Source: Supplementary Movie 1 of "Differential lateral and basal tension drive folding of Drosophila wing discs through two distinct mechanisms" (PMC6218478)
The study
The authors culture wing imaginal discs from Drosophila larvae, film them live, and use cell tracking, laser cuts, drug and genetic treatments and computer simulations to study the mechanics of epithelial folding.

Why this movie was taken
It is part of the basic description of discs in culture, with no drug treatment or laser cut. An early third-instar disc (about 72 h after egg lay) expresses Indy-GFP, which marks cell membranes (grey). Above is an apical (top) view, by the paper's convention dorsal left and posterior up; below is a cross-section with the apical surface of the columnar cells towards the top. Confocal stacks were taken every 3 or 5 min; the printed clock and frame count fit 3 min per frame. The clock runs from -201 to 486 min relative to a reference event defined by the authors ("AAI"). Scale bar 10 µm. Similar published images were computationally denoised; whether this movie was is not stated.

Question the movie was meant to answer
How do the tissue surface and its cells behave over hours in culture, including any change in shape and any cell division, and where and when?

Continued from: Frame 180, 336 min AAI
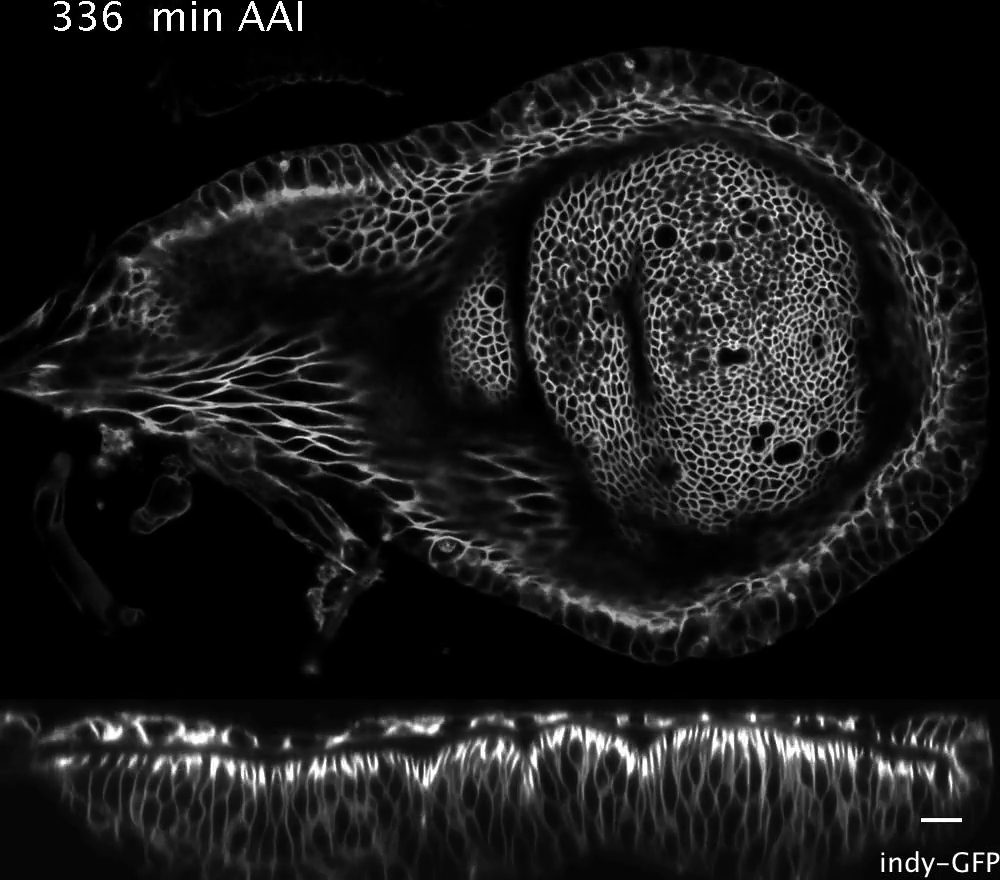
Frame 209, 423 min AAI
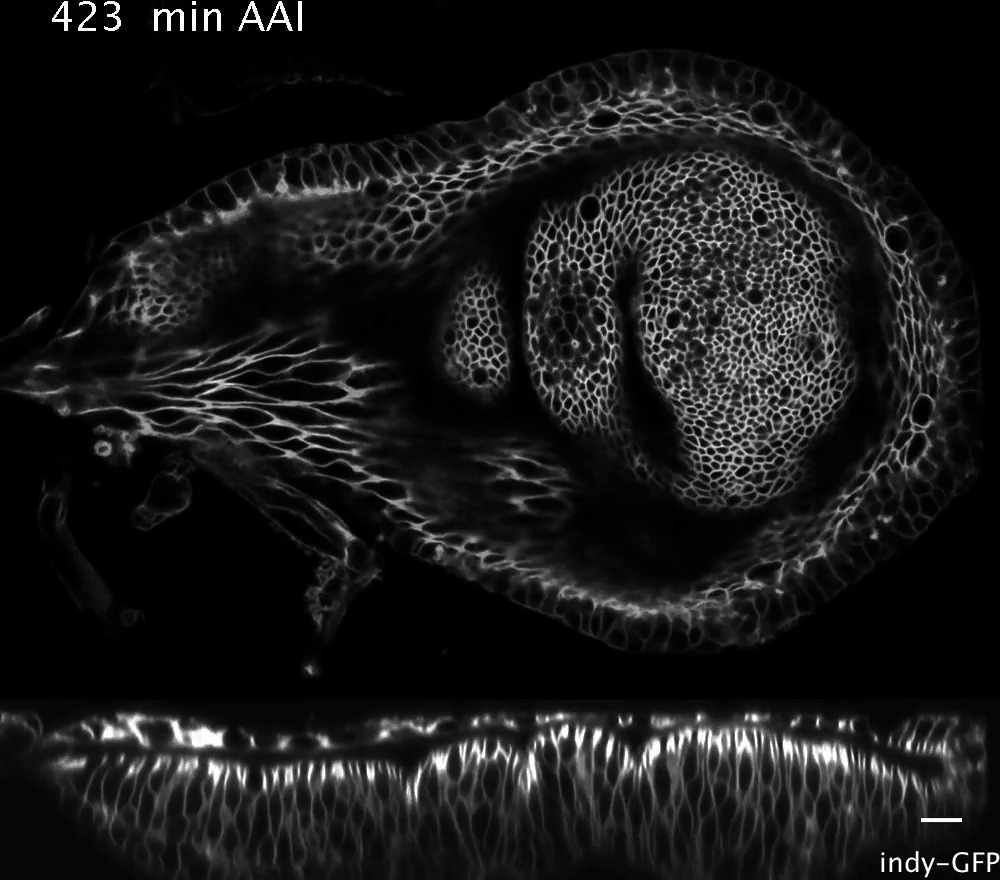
The pouch-side hinge fold is now progressing mainly anteriorly, so the hinge is becoming a separate ridge. Its groove, a slit with a faint anterior tail at 336 min, deepens along that tail by about 408, and by 423 only a dim strip of cells joins hinge to pouch around its anterior end. Posteriorly the two remain continuous, so the fold is still incomplete there. In section all three furrows persist, and the notum-side surface now sits a clear step below the hinge. Larger, fainter profiles along the hinge crest are probably columnar cells cut below their apices as the ridge rises through the plane.

Mitosis stays low and patchy while this happens. A few pouch cells round at 366, several cluster beside the groove at 393, and few large ones remain by 423. Anterior marginal cells round from 351 to 408, then ventral and posterior ones. Continued deepening despite sparse division favours sustained local tension changes over mitotic rounding or crowding, though slow growth could still contribute.

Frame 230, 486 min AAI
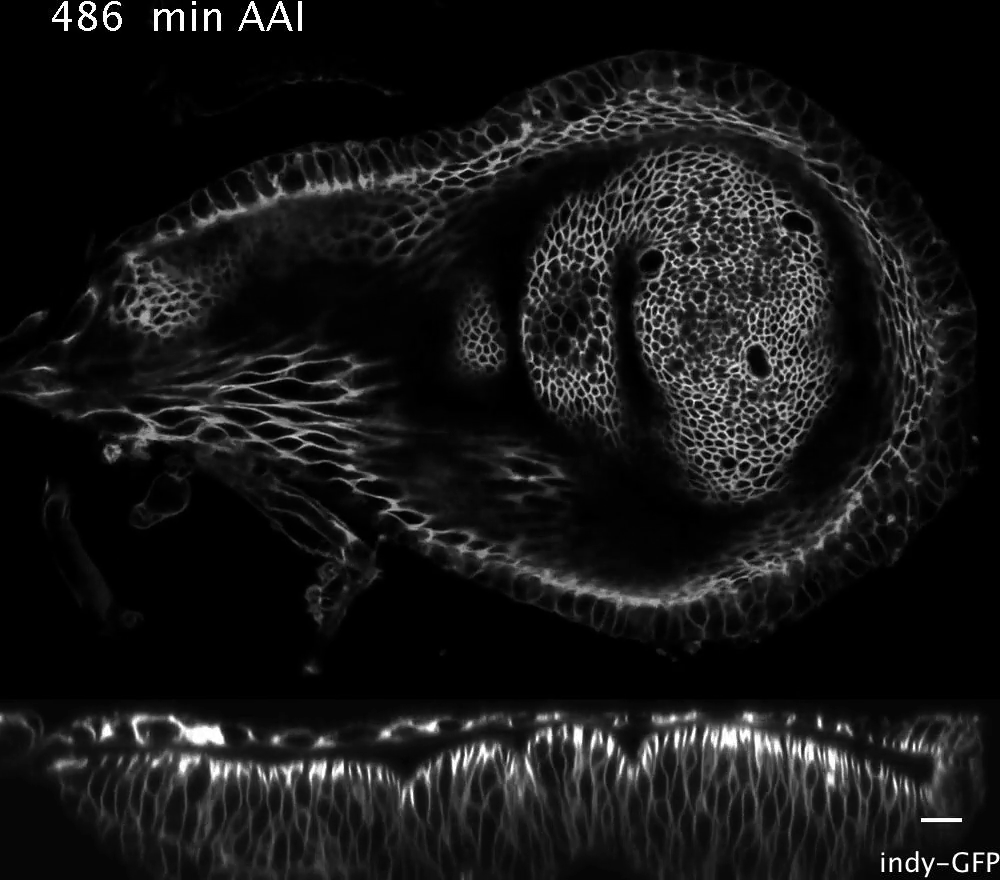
The pouch-side fold breaks through anteriorly, so hinge and pouch now meet there across an open cleft instead of a continuous displayed surface. The dim strip of cells joining them at 423 min fades by 435-444 and stays out of the plane, as expected if those cells are carried down as the furrow lengthens. A broad posterior bridge remains, so the fold is still incomplete there. In section the three furrows persist with tall columnar cells between them. The hinge-notum patch shrinks and the ventral pouch rim recedes, consistent with further bending or doming, though slight tilt could contribute.

Division continues at a low rate: two pouch cells round at 477 are elongated by 486, probably in anaphase or cytokinesis, while a third nearer the anterior tip has already lost its large profile. Anterior marginal cells round at 444 and mostly settle by 465. No mitotic cluster accompanies the breakthrough, again favouring sustained, position-specific tension, which this membrane label cannot measure.

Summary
The wing disc's columnar epithelium is a sheet of tall cells that divide near its apical surface beneath a thin peripodial layer. At -201 min it is nearly flat. Mitoses already under way finish and division nearly pauses by about -192, then rebounds by -123, mostly in the pouch. A faint indentation within the hinge, the hinge-hinge (H/H) fold that sets the clock's zero, appears at -9 to 15, becomes a sharp groove by 39-51 and extends from its anterior part across the hinge by 162. Near the hinge-pouch (H/P) boundary, a streak and passing pits appear from about 36; a lasting slit forms posteriorly at 198-234, extends anteriorly and separates hinge from pouch there by 435-444, leaving a posterior bridge. A third, hinge-notum (H/N) gap opens dorsally at about 180-249. The section shows three dips by 249 and three furrows by 336, with tall cells between rounded ridges. Position-specific changes in basal or lateral tension probably drive this, since furrows persist after nearby mitoses end. Division peaks at about 15-100 and becomes sparse after 340.

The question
The movie answers this clearly for surface shape and partly for division. An almost flat sheet (-201, -54) acquires a groove within the hinge (87), then parallel furrows that bound the hinge (336, 486), over about eight hours. H/H comes first; the H/P and H/N folds become lasting at overlapping times, so their order is not settled. Cells round and divide throughout, mostly in the pouch, with shifting clusters and activity at the margin: about 5 rounded pouch and hinge cells near -180, about 20 from 20 to 100, and about 3 after 340. Declining mitosis is known in cultured discs (PMC4159298, PMC12180983), so the late fall may be a culture effect. Tilt and doming remove cells from view, so the scarcity of notum divisions and true division rates remain uncertain. One untreated disc shows no forces and cannot establish cause.

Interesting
First, mitosis nearly stops early and then rebounds. This could be a temporary G2 hold after explantation, although other cultured discs slow without one defined checkpoint arrest (PMC4159298). I am fairly sure of the dip, unsure of its cause; FUCCI reporters in several discs, with different delays before imaging, would test it.

Second, early pits near the H/P boundary come and go among rounding cells, whereas the lasting slit forms elsewhere along that boundary while mitosis is recovering. Rounding probably perturbs the surface without making the fold. In the same study's Cdc2-mutant disc, which shows no rounded cells, both the H/H and H/P folds still form, so division is not required. Confidence is fairly high on that point and low on whether rounding delays the fold; comparing lateral and basal recoil after laser cuts at each fold would address the mechanism.

Third, the two main folds spread in opposite directions: H/H from anterior to posterior, H/P from a posterior start toward the anterior edge, while staying bridged at the far posterior end. Compartment-specific patterning could set this, but tilt could mimic it. Confidence is moderate for the pattern in this disc and low for its cause; compartment markers and full-depth reconstructions across several discs would test it.

